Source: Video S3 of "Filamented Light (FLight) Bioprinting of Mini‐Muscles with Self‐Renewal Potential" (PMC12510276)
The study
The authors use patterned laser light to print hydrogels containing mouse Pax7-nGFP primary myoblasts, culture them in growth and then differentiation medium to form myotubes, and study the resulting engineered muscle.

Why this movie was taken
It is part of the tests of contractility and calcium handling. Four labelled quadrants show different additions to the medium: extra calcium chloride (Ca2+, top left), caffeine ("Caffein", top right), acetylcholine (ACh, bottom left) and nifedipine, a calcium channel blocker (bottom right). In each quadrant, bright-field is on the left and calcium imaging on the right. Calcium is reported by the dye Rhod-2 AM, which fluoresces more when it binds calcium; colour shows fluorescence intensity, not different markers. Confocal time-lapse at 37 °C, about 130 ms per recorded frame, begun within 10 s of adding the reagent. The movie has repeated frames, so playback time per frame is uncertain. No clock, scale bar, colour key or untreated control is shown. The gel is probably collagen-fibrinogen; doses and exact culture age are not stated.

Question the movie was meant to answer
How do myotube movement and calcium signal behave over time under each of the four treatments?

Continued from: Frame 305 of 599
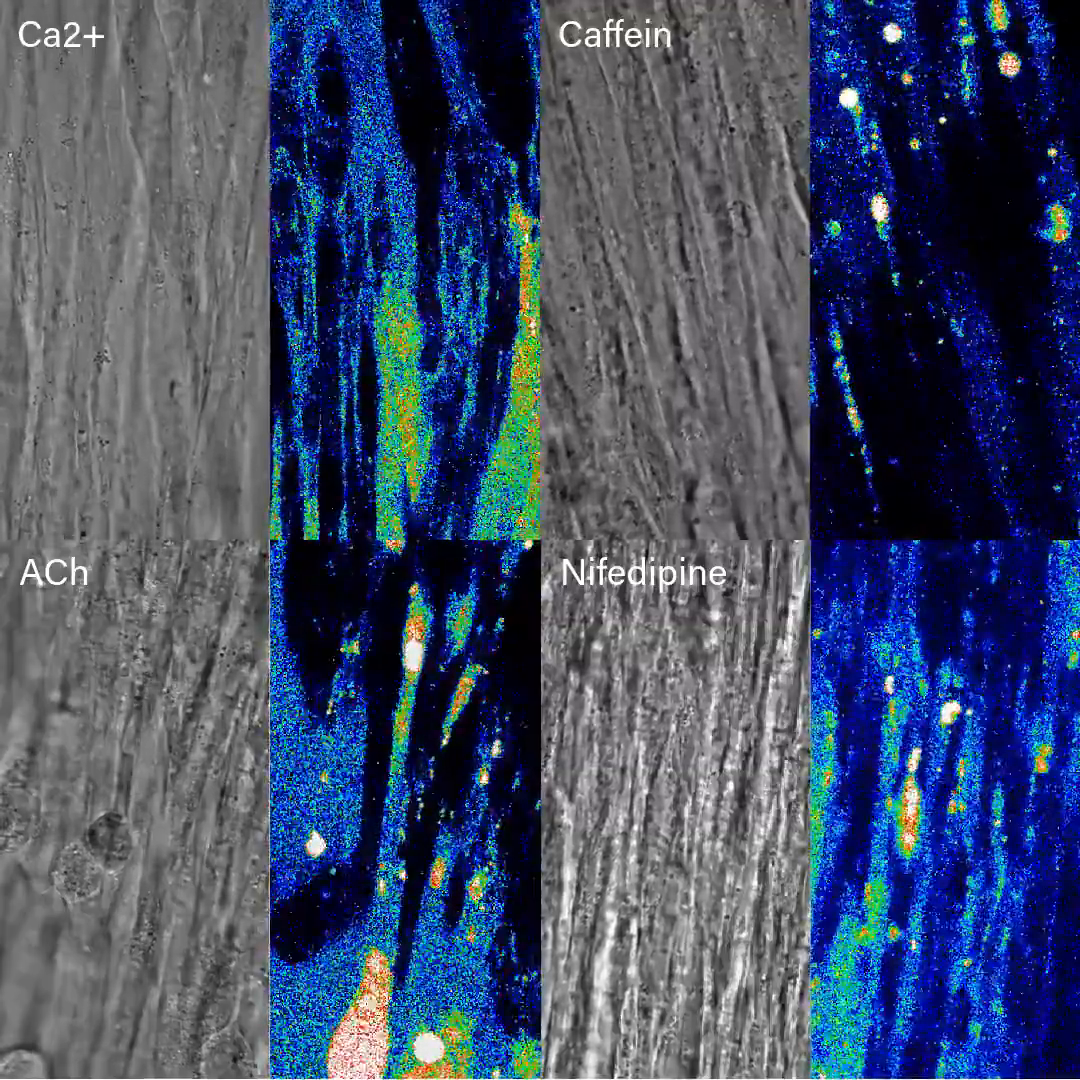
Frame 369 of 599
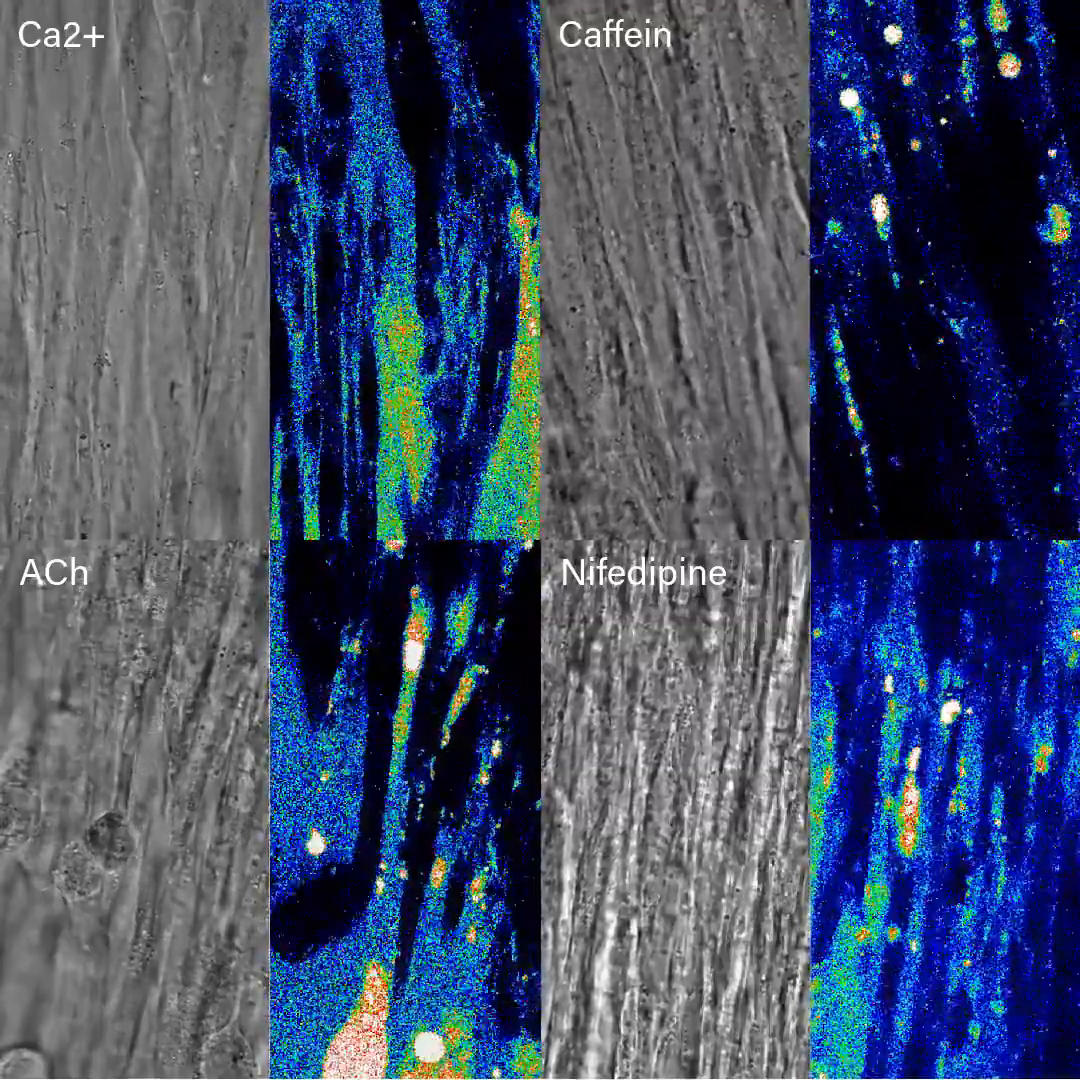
Under acetylcholine another slow bulge runs down the dark space, pushing the broad myotube's edge and the slender cell apart and then letting them close again. The wide cell's tip first advances slightly, then withdraws markedly as the fibre beside it in bright-field is pulled the same way. Fibres toward the sides of the field barely move, so a local contraction, not focus or drift, drives this. The two compact bodies shift much less. No Rhod-2 rise spreads with the bulge, perhaps because the contracting cell loaded little dye.

The bundles under added calcium and caffeine twitch about six times each in this stretch of about 2.2 s, and the nifedipine band about three times. None is speeding up, slowing or falling silent about 13 s into recording, so no progressive drug action is visible on the beat.

The bright myotubes with added calcium hold the same Rhod-2 level during neighbouring twitches as between them, which fits uneven loading or steadily raised calcium and not firing.

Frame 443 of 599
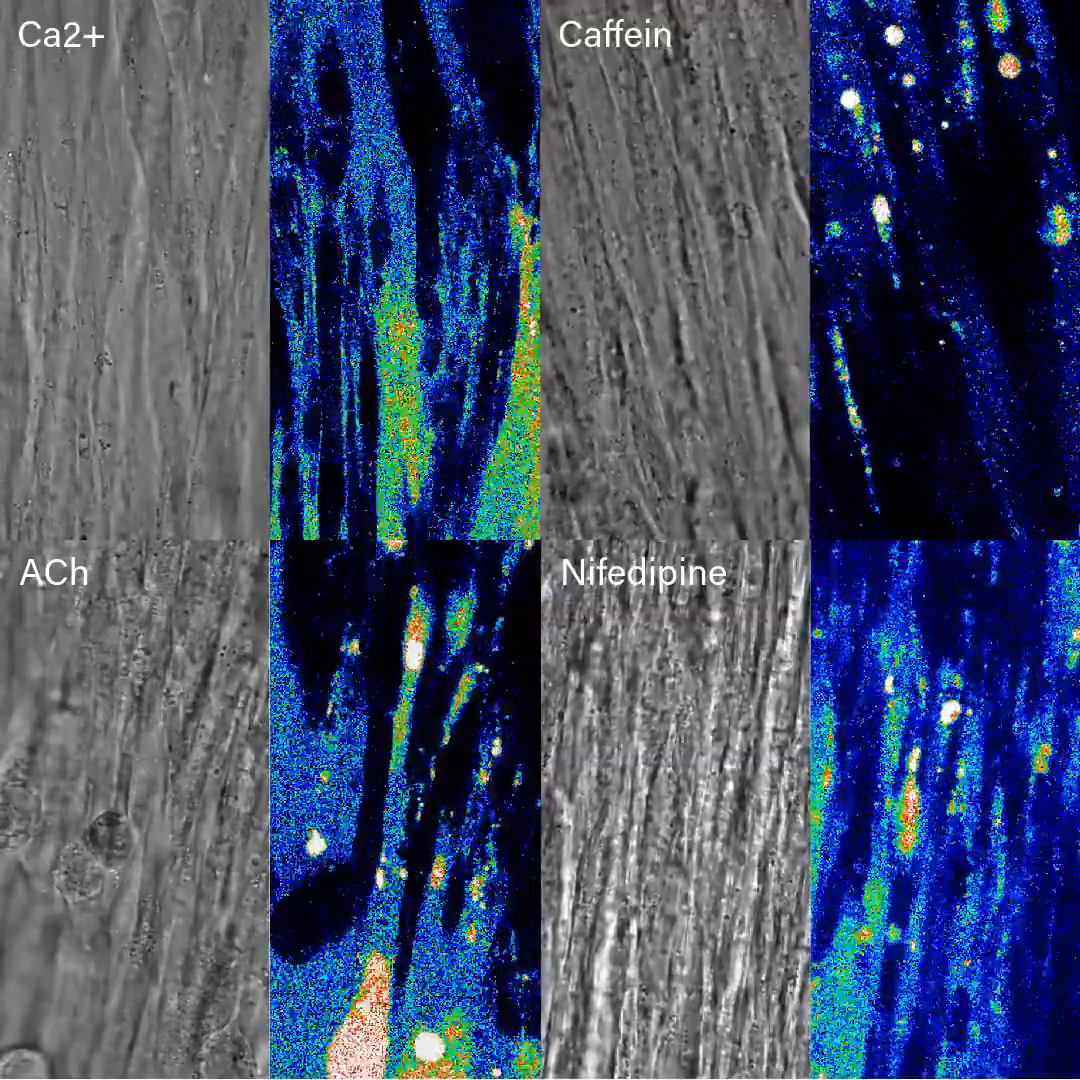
Myotubes hold their different rhythms about 15 s into recording. In this stretch of about 2.6 s the bundles under added calcium and caffeine each twitch six or seven times, while the nifedipine band makes about four smaller pulls. With added calcium the broad myotubes show no gradual Rhod-2 climb, so extra calcium is not visibly overloading them; entry is small or is matched by SERCA and plasma-membrane pumps.

Under acetylcholine one more slow bulge passes down the dark space, now widening its middle more than in the first passages. The wide cell's tip advances again. The contracting myotube therefore keeps going in the presence of agonist, with no sign here of the run-down that receptor desensitisation might cause if acetylcholine were driving it.

Under nifedipine the brightest segment goes on fading, while most surrounding cells hold their level. Falling calcium, dye loss or local bleaching, or slow focus change could each explain a decline confined to one segment; it does not demonstrate Cav1.1 block.

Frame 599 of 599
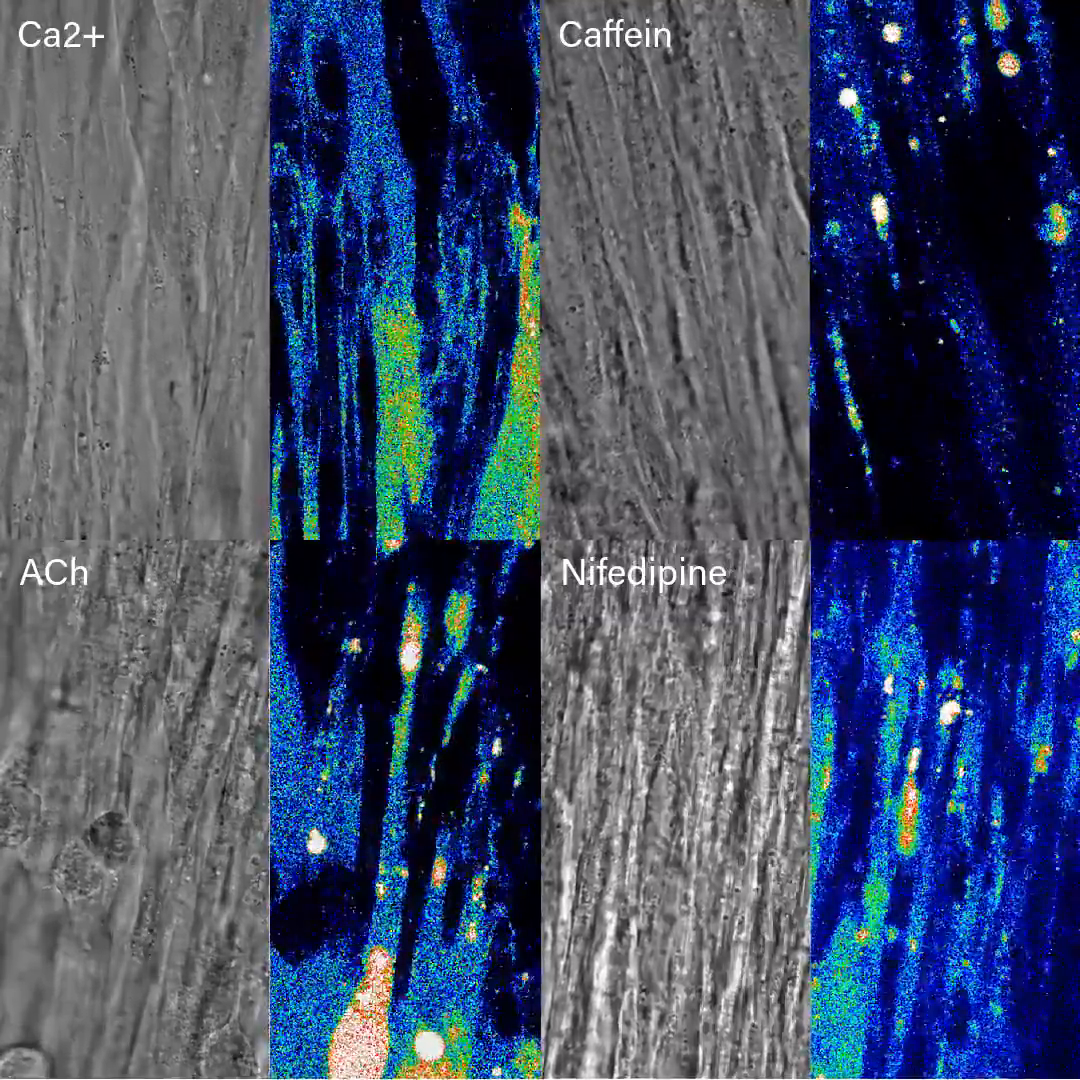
Myotubes in all four fields are still moving when recording ends, after about 21 s. Under acetylcholine two more bulges travel down the dark space, about 2.3 to 2.6 s apart, and widen its middle by about a third. The wide cell's tip draws back over roughly 2 s, then advances over about 2 s to its furthest position. Side fibres hardly move, so a myotube, probably poorly loaded with Rhod-2, is contracting slowly and repeatedly and pushing its neighbours aside. No calcium rise spreads with it. Without an untreated control beside it, the slow rhythm cannot be credited to acetylcholine.

The bundle with added calcium ends still twitching about 2.7 times per second, the caffeine bundle roughly three times, and the nifedipine band about 1.5 times with a much smaller stroke. Caffeine-treated cells therefore have working release and refilling, although most stay too dim for Rhod-2 to show it, and added calcium produces no progressive Rhod-2 rise. Continued beating under nifedipine shows that excitation still reaches contraction there; its smaller stroke could be partial block or simply a different field.

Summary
Parallel mouse myotubes follow the filamented gel, and some contract under all four additions throughout about 21 s of recording. In skeletal muscle generally, depolarisation moves Cav1.1, ryanodine receptors open, released calcium drives contraction, and SERCA restores it.

With added calcium, a flank bundle of thin, dim myotubes twitches about 2.7 times per second. Under caffeine an oblique bundle twitches roughly three times per second. Under nifedipine a central band beats about 1.5 times per second with a several-fold smaller stroke. Neighbouring cells move far less, so this is not stage motion. Acetylcholine-treated myotubes show no fast twitch; a slow bulge travels along a dark, probably poorly loaded myotube eight times, about every 2.5 s.

No Rhod-2 wave spreads in any field. With added calcium, the broad bright myotubes hold their signal. Under acetylcholine one short cell fades while the cell above it brightens, and under nifedipine the brightest segment fades steadily.

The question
The movie answers well for movement and poorly for calcium. Movement is fast twitching with added calcium and caffeine, smaller and slower beating with nifedipine, and slow travelling contraction with acetylcholine. These rhythms persist from start to end. Calcium signal is mostly steady; only part of the caffeine bundle brightens clearly with its twitches, by about a quarter, and a change of focus could contribute.

These are descriptions, not proven drug effects. There is no pre-drug baseline, one field represents each treatment, and myotubes contract spontaneously in the study's separate untreated movie. Images about 130 ms apart sample fast beats too coarsely to exclude still faster rates. Beating under nifedipine does not mean the drug failed: in mouse muscle, calcium entry through Cav1.1 is dispensable, and 10 µM nifedipine raised diaphragm twitch force [PMC5589907].

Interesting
1. The slow bulge under acetylcholine always runs the same way, pushing the broad myotube and the slender cell apart. It may be a contraction wave in an immature or steadily depolarised myotube. I am confident of the rhythm and direction, unsure of the cause. Test with better dye loading, an untreated control, tubocurarine and a myosin inhibitor.

2. Under caffeine, Rhod-2 brightens in step with twitching in part of the bundle. This still holds after allowing for the cell's lengthwise and sideways movement, so a calcium transient is plausible, but tilt into focus is not excluded. Confidence is moderate. Test with faster imaging, a calcium-insensitive reference dye, and ryanodine.

3. With added calcium, the brightest myotubes are not the ones twitching, and the central one's bright part ends at a nearly fixed boundary. High steady Rhod-2 may mark heavy loading, trapped dye or stressed cells that no longer fire, and the boundary may separate overlapping cells. I am confident of the pattern, unsure why. Test with membrane labelling, z-stacks and electrical stimulation of single cells.

